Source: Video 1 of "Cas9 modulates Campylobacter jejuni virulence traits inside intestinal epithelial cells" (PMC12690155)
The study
The authors compare wild-type C. jejuni strains with cas9 gene deletion mutants and complemented mutants, and test what Cas9 does in cell envelope permeability, antibiotic susceptibility, motility, and the interaction with human intestinal epithelial cells.

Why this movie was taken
It belongs to a set of four recordings of swimming in liquid, covering strains GB11 and NCTC11168, each as wild type and as cas9 deletion mutant. The file carries no descriptive caption or label; from the order in the text it is most likely wild-type GB11, which makes Cas9, but this is not certain. Bacteria were diluted to OD600 0.2-0.4 in 2 ml cell culture medium pre-heated to 37 °C and recorded immediately, on an Olympus phase-contrast fluorescence microscope with a ×40 magnification. Single panel; no fluorescent marker is mentioned for these recordings. Frame interval, duration and scale are not given.

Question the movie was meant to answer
Do the bacteria of this strain move in liquid medium, and if so, with what pattern?

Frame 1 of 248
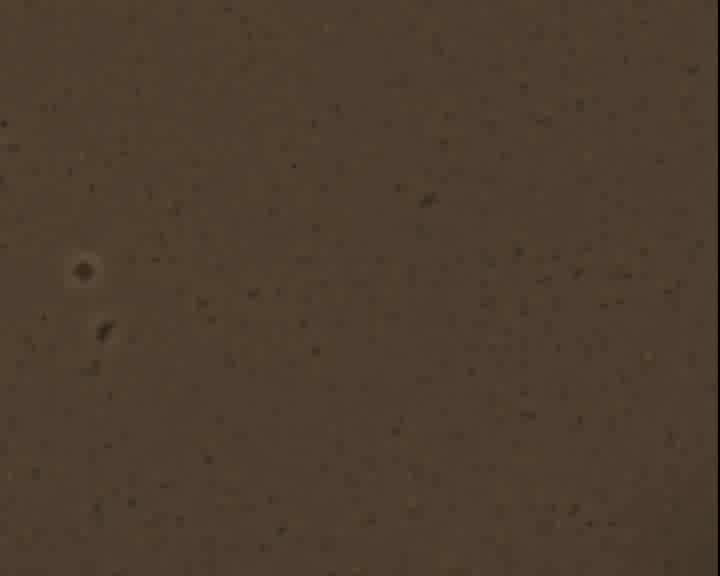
Campylobacter jejuni is being filmed just after dilution into culture medium pre-heated to 37 °C, most likely wild-type GB11 with Cas9 intact. From other work, each cell is a thin, helical rod, a few micrometres long, usually with one flagellum at each pole. Rotary motors in the envelope, driven by ions flowing inward down the membrane gradient, turn these filaments. In thin broth about half of swimming cells wrap the leading filament around the body while the trailing one pushes, and in viscous medium nearly all do; a change of direction swaps which filament is wrapped (PMC7332011). Chemoreceptors bias these switches, and in the gut this swimming carries the bacterium through mucus to the epithelium.

Cas9 is best known as the nuclease that cuts foreign DNA. The study asks whether losing it also alters the envelope and motility, so this recording probably serves as the reference for the deletion mutant.

The bacteria appear dispersed: many small, faint phase-dark specks lie scattered, most too coarsely resolved to show a helix or to be told from compression noise. Two darker, haloed bodies, one round and one elongated, could be in-focus cells, a coccoid form, a small clump or debris. One still frame cannot separate swimming from Brownian motion or drift; independent, directed paths would be the evidence.

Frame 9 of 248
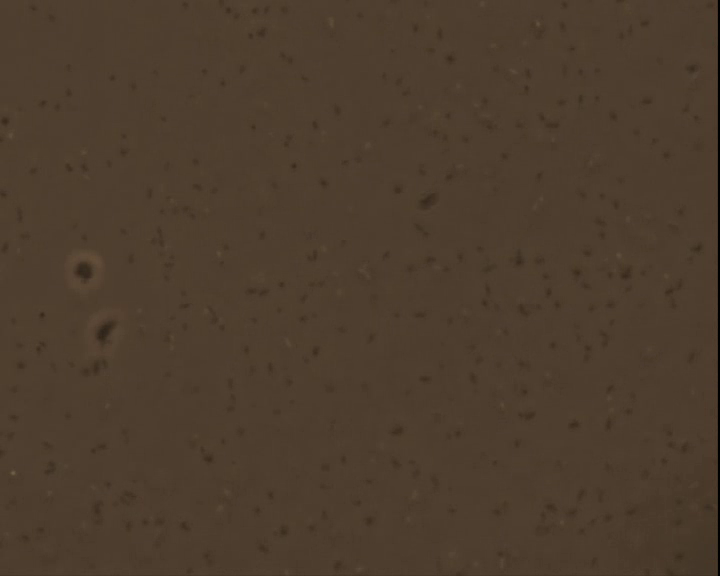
The suspension turns out to be denser than the opening frame suggested. Many short, dark rods and dots now fill the medium, but this is the video encoding sharpening after its blocky start, not cells arriving or multiplying. Most are plausibly single *C. jejuni* cells or short pairs. The scattered bright specks are probably bacteria above or below the focal plane, where phase contrast inverts, so the population occupies some depth.

No cell can yet be followed along a clear directed run. The round and elongated haloed bodies and several small dark specks keep their places, so bulk flow is not sweeping everything along. They may be settled or attached cells, coccoid forms or debris. Fainter specks change between frames, but swimming, focal drift and encoding could all do this.

In other work, *C. jejuni* swims tens of micrometres per second; with no frame interval or scale given, this short stretch cannot establish motility or its absence.

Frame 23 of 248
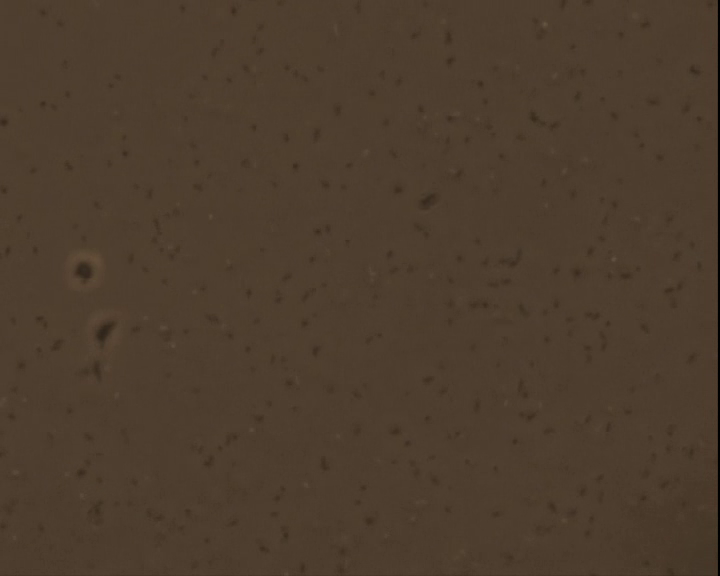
The *C. jejuni* population now separates into cells that swim and cells that stay put. Of some 330 paths that can be followed here, about fifty advance roughly two cell lengths or more on one heading. The clearest cell covers about six cell lengths toward the elongated body, in smooth steps with no reversal. Brownian collisions would keep redirecting a cell this small, so flagellar thrust is the likely cause. The headings point all ways and fixed cells lie among the movers, which argues against bulk flow or a stage shift. In two companion recordings of this set almost no cell moves like this.

The haloed bodies and many small rods keep their positions. The rods are probably settled or stuck to the glass, with idle or obstructed flagella, or non-motile or dead. The dark body near the middle is not part of the culture: it has the same place and shape in all four recordings, so it is a mark in the optics.

Other specks vanish or appear as cells slip through the thin focal layer, so many runs are seen only in part.

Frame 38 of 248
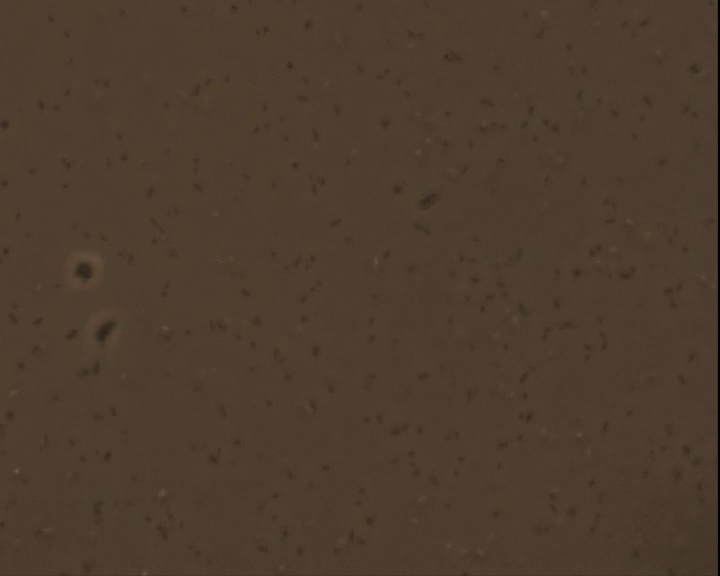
The *C. jejuni* swimmers keep crossing the field cell by cell, with no shared direction. About fifty followed cells again make directed paths, the longest roughly five cell lengths and nearly straight, while neighbours a few cell lengths away stay where they are. That persistence fits flagellar thrust better than diffusion.

Beside the elongated body, two movements meet. A loose group of rods on its outer side opens out and one rod advances toward the body, while another cell appears at the body's edge and heads outward. By the end one dark speck lies between, so the two have probably met or overlapped. The outward cell may be one that reached the opposite side of the body shortly before and passed over or under it, but I cannot follow it across.

The haloed bodies and the two dark specks just below the elongated body hold position, which fits adhesion or settling, or debris, rather than free swimming.

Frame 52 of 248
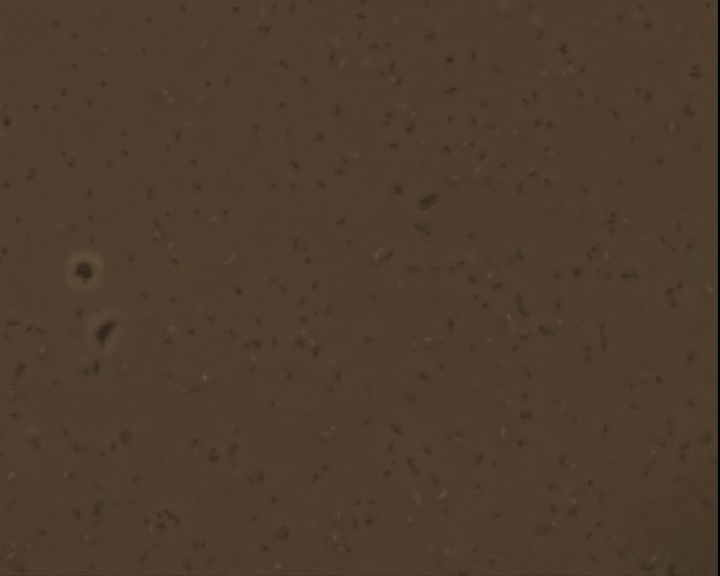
The *C. jejuni* suspension keeps turning over around a fixed subset of cells, because a minority of cells swim. About fifty followed cells make directed paths. One passes close beside the round haloed body and continues away for about five cell lengths, and another near the lower edge leaves a group and covers about four.

Below the elongated body, two rods move side by side, away from it, for about three cell lengths, and end in a tight turning pair. Their shared course could be parallel swimming or a brief pairing. The speck that lay beside the elongated body has moved off, so that contact, if it was one, did not last. Farther below, several rods form a loose arc where fewer lay before, probably a chance gathering.

The two dark specks just below the elongated body stay put, as adherent cells or debris would. The movers' headings point in all directions, so a current is an unlikely cause and flagellar thrust the probable one.

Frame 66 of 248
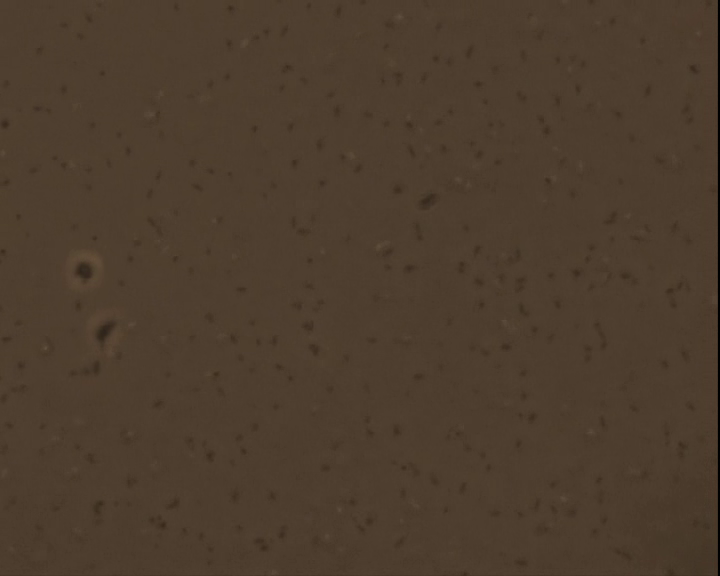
A single held *C. jejuni* cell can now be followed beside the swimmers: the rod just below the optical mark near the middle turns almost on the spot, from oblique to nearly upright, in small successive steps of the same sense. It pivots by roughly 45 degrees with little travel, while its small round neighbour stays fixed. Brownian torque on a rod held at one point could produce this. A weak flagellar torque is also possible, but there is no full revolution as a freely spinning tethered cell would make.

Several nearby rods and pale out-of-focus cells also shift or tilt only gradually. Others clearly travel: on the far side of the mark, two cells move about four to five cell lengths in opposite directions, each nearly straight, and close to fifty followed cells make directed paths. Opposite headings a short way apart exclude a common current, so these are probably swimming. The interval shows held, jiggling and swimming cells side by side.

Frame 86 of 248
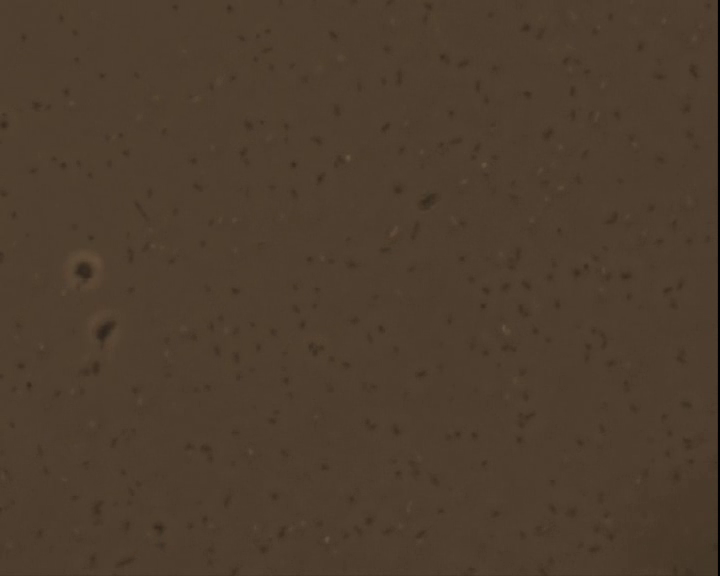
A *C. jejuni* swimmer passes through a resting group: near the lower edge a rod approaches the compact group of dark specks, merges with it, draws out from the other side as a long curved shape, then separates and travels off, leaving the group compact again. One cell passing over or through held neighbours explains this best, though an exchange of cells within the group is not excluded.

Elsewhere about seventy-five followed cells make directed paths over this longer interval. Below the elongated body, two cells each cover about six cell lengths, while the two dark specks immediately beneath that body stay put throughout.

The held rod below the optical mark carries its slow turn just past upright and slows, without becoming a spin. Above the round haloed body, a long thin rod, perhaps a dividing pair, creeps roughly one body length along its own axis, which could be weak thrust or the easier lengthwise diffusion of a rod. A pale cell nearby turns gradually, consistent with a body tilting through the focal layer.

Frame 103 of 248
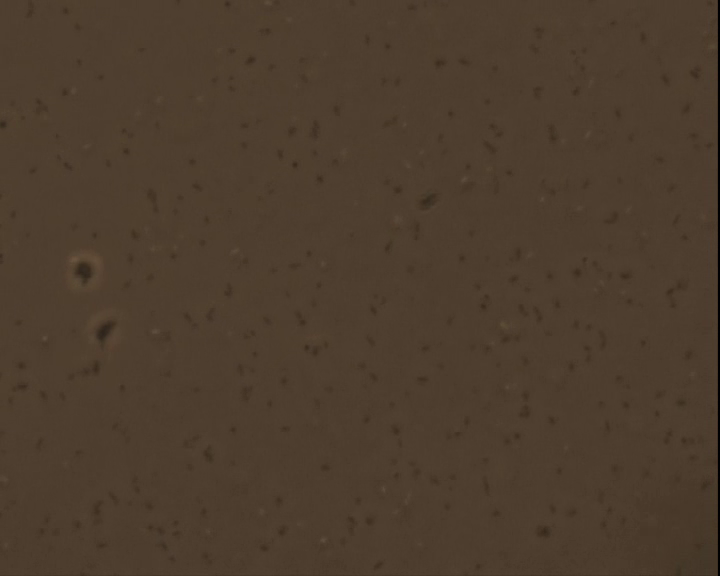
The *C. jejuni* cells to the right of the elongated body draw together, part and regroup, while swimmers cross between them. One cell leaves this region on a nearly straight path of about five cell lengths, and about sixty followed cells across the field make directed paths with no common heading. Swimming cells therefore mix with held ones, and the gatherings are probably crossings rather than clumps.

The long rod above the round haloed body turns nearly upright close to a neighbouring rod, ending its lengthwise creep, so that creep was not the start of a run. The pale cell beside the optical mark becomes shorter and rounder, probably tilting end-on. The group near the lower edge opens into an arc and then a line of separate cells, so the curved arm is best read as several cells spreading out rather than one tipping cell.

Near the lower edge, one dark spot is lost and another appears far away. Focal entry and exit could explain both; they need not be one swimmer.

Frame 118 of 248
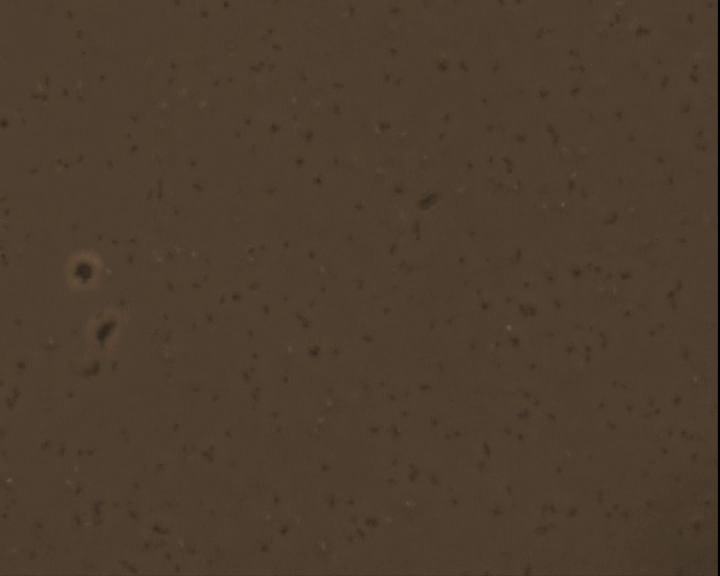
The *C. jejuni* suspension keeps its mixture of swimmers and held cells. One cell starts beside the small round cell next to the optical mark and moves away from it for about four cell lengths without reversing, and another runs a similar distance upward to the right of the elongated body. Nearly fifty followed cells make directed paths in all directions, as independent flagellar thrust would give.

Right of the elongated body, two rods come together, briefly form a V or short chain, then lie apart again. This looks more like a chance encounter than lasting adhesion or a dividing pair separating, though overlap at different depths cannot be excluded.

Below them, a dark cell and its fainter neighbour keep their place. The long rod above the round haloed body remains nearly upright with little further travel, and the rod below the mark also stays put, so its earlier turning has not become a spin. The dark spot near the lower edge fades almost in place, favouring focal exit over swimming away. The held cells' motors could be stopped, weak or obstructed.

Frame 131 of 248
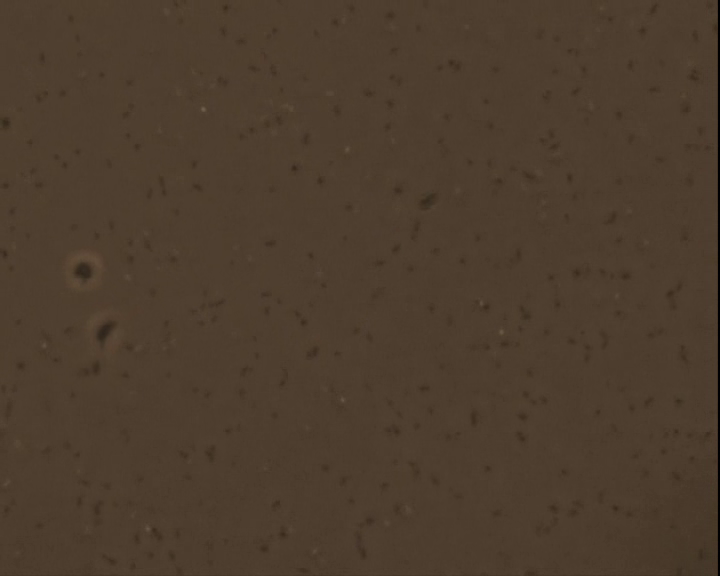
The *C. jejuni* suspension holds two kinds of cell, some keeping their places and others travelling. To the right of the elongated body, two dark rods become a stretched-out line and then a loose cluster of several rods. Members change between closely spaced moments, so cells are passing through rather than sticking together.

Nearby, a small branched group farther below only rocks, the long rod above the round haloed body leans slightly past upright, and the rod below the optical mark scarcely moves. These fit weak adhesion to the glass. A curved row of rods near the lower edge could be a chain or a chance alignment.

Continuous runs are also plain here. Near the lower edge a cell leaves a crowded patch and moves steadily away for about four to five cell lengths, and some forty-five followed cells make comparable or shorter directed paths. Slow and held cells are the easiest to trace, so the swimmers that can be followed are a minimum count.

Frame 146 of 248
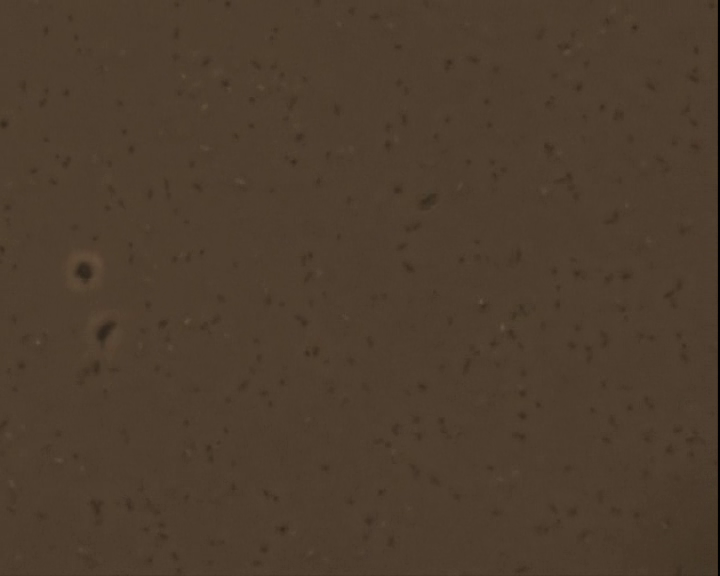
The *C. jejuni* cells fall clearly into anchored cells and loose neighbours that come and go around them. Right of the elongated body, the cluster spreads into a scattered line within a few frames and then regroups as fewer, different cells, so it was a passing gathering and not an adherent clump. The curved row near the lower edge also comes apart, which favours chance alignment over a chain of undivided cells.

Many other dark rods stay within about a cell length of their places, and the two dark cells just below the elongated body hold theirs. The rod below the optical mark swings from nearly upright to nearly flat with one end staying put, as a cell held at one point would.

The loose cells include unmistakable swimmers. One crosses the lower middle of the field for about six cell lengths on an almost straight line, and another covers about five on a different heading. About fifty followed paths are directed and share no direction, so flow is unlikely and flagellar thrust the probable cause.

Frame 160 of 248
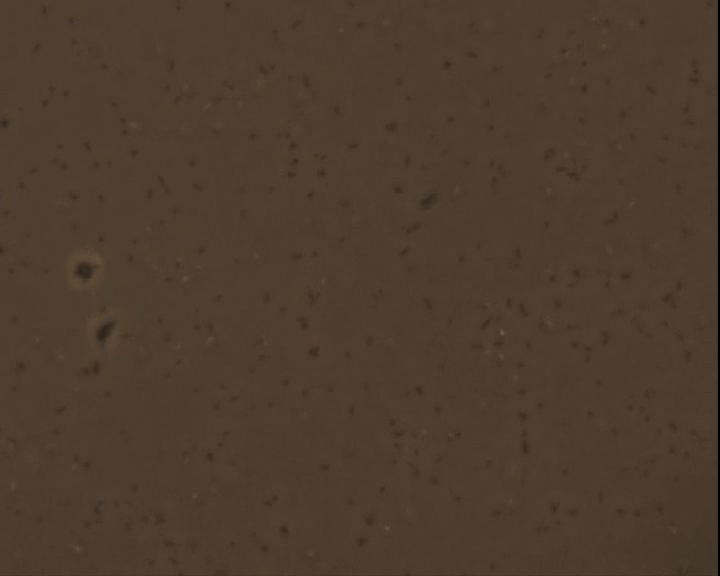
Several *C. jejuni* cells make clean runs at once. Just above and to the side of the round haloed body, two cells advance one behind the other, each for about five cell lengths without reversing. A third, a rod below the optical mark near the middle, moves away from it obliquely downward and roughly along its own axis, covering four to five cell lengths in uneven steps. Some forty followed cells make directed paths here.

Motion along the body axis, held for this long, fits flagellar thrust far better than diffusion. A local current is unlikely, since the rod nearest the third mover holds its place and the small one beside it mainly turns. The two that travel together share a heading, but other swimmers head elsewhere.

The long rod above the round haloed body leans slightly further, with little travel. Many neighbours likewise remain adherent, settled or only weakly moving.

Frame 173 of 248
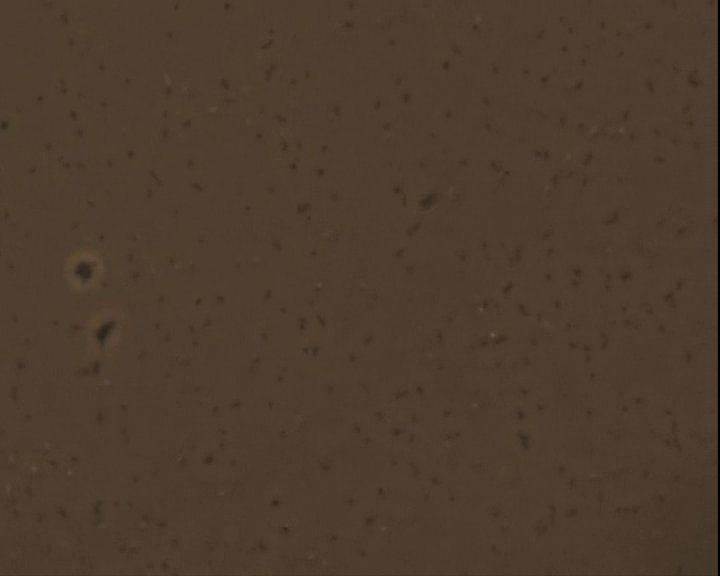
The *C. jejuni* suspension remains a mixture of held cells and swimmers. One cell starts in the gap between the two haloed bodies and travels outward for about five cell lengths, advancing at every moment, while another crosses the upper field for a similar distance. About fifty followed cells make directed paths. The rod that had moved away below the optical mark leaves the area early, and nothing later in the interval can be linked to it with confidence.

Below the mark, the held rod begins to swing back from nearly flat, while near it a second rod separates from the small round neighbour and starts toward it.

Elsewhere, a short column of dark cells breaks up, its members shifting or fading separately, which looks like independent exchange through the focal layer rather than a clump or an undivided chain. The long rod above the round haloed body leans slightly, its shorter neighbour scarcely moves, and two rods right of the elongated body mostly keep their places. Weak adhesion could explain all of these.

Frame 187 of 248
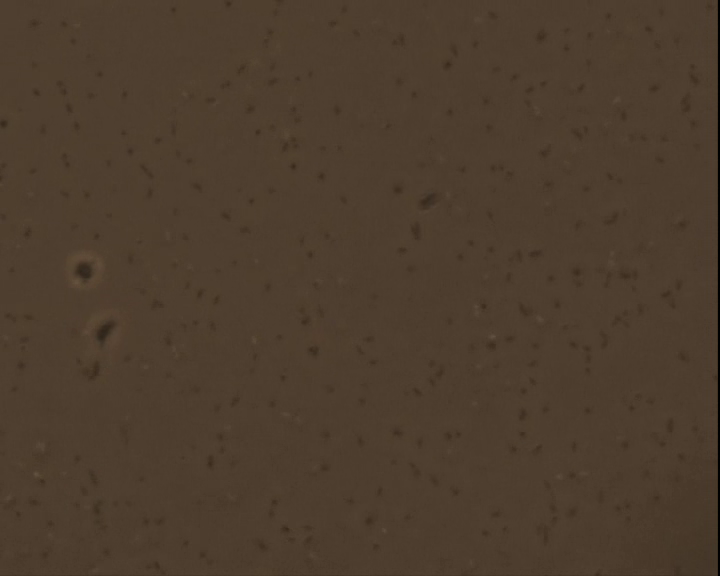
*C. jejuni* swimmers now come into contact with held cells. Below the optical mark, a rod that left the small round cell beside it travels to the held rod and lies against it, just as the held rod swings from oblique to upright. The two then stay together, so contact can at least briefly stop a moving cell. Below the elongated body, another cell advances upward for about four cell lengths and reaches the pair of dark cells there.

Between the elongated body and the mark, a tilted rod leaves a small group of neighbours and moves obliquely downward, roughly along its long axis, for about five cell lengths. Its neighbours keep their places, so a local current is unlikely and flagellar thrust probable. On the outer side of the elongated body two more cells run away from it, one behind the other, and over fifty followed cells make directed paths.

Farther right, several rods briefly line up in a column, then scatter, another chance gathering.

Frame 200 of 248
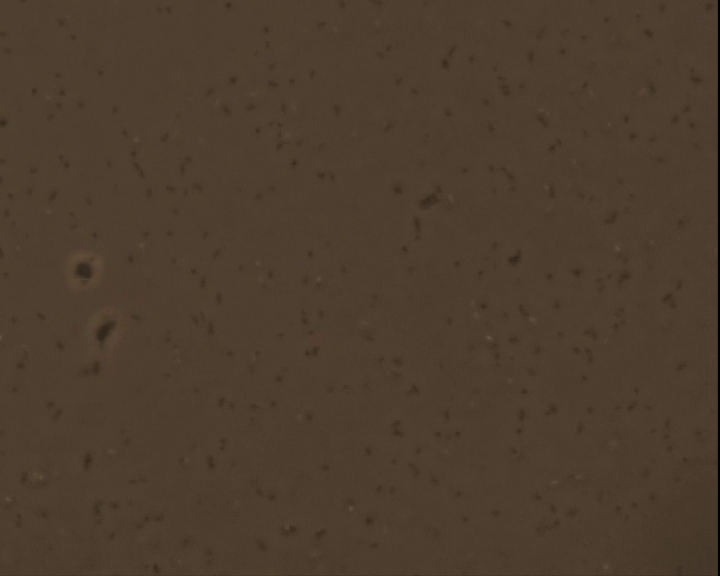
A *C. jejuni* cell leaves the group just below the elongated body. A short arm first extends from the group, then separates as an oblique rod that moves away, down and outward, at each successive moment, covering three to four cell lengths roughly along its own axis. The darker cell and its faint neighbour stay behind, so the leaver is probably a visitor, perhaps the cell that recently reached this group. A second rod lies beside the mover at the end, so its final position is uncertain.

Farther below, another rod moves about a cell length toward the group, then stalls and turns more upright, while a nearby rod stays fixed. Such opposed movements argue against a local current.

The departure is one of many runs: some forty-five followed cells make directed paths across the field, the longest about four to five cell lengths. Flagellar thrust is the likely cause, and contact with held cells seems to interrupt a run without trapping every cell.

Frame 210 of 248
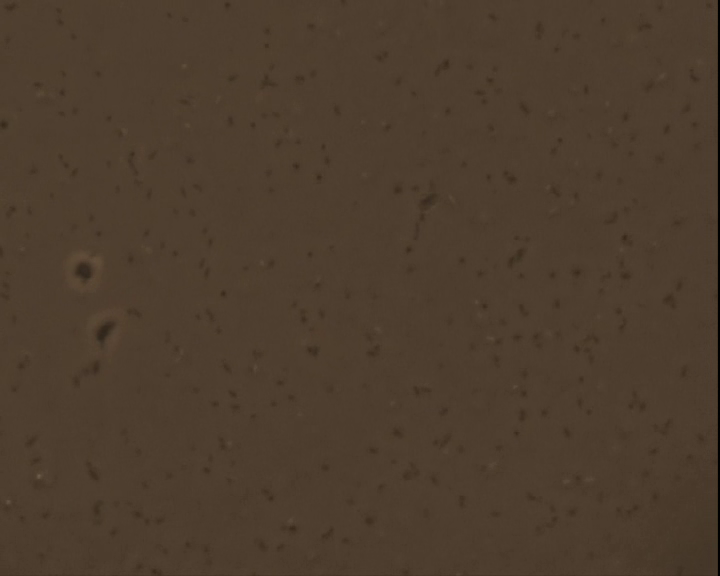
The *C. jejuni* cell that left the group below the elongated body keeps going. An oblique rod, very probably the same cell, continues down and outward roughly along its axis for another three to four cell lengths without a reversal, so the whole path is now about eight or nine. The second rod beside it leaves some doubt at the start. Diffusion should have scrambled such a path more than this, so flagellar thrust gains support, as it does from some thirty other directed paths in this interval.

Meanwhile another cell approaches that same group from its outer side, over a similar distance, then slows as it comes alongside the outermost member. The two cells' differing headings and the fixed group between them argue against a current. The newcomer's slowing could be drag against its neighbours, contact with the glass or chance.

Farther below, a dark rod or pair tilts back and forth, ending leaned the opposite way without travelling, as a loosely held cell might.

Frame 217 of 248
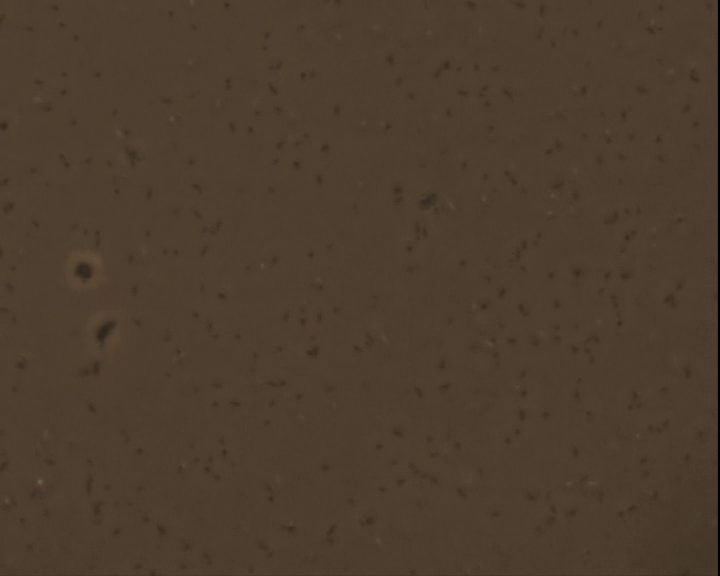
The *C. jejuni* newcomer passes the group below the elongated body and swims on. It is present at every moment as one small rod, slides past the outermost member, then heads down and inward for three to four cell lengths, speeding up once it is clear. It does not stop, so contact with the group only slowed it. The two darker cells stay in the group.

Over the same interval, two small cells that had met at the upper side of the elongated body separate: one moves up and away by about three cell lengths, the other away from the body on a different heading. They may have crossed rather than turned, since their identities cannot be held through the contact.

Opposed paths past fixed neighbours argue against a current, and flagellar thrust is the likely cause. Farther below, the tilting rod swings to the opposite slant, back, then nearly upright, without travelling. This fits a loosely held cell under Brownian torque, or one whose motor switches direction, better than a cell spinning steadily on a tether.

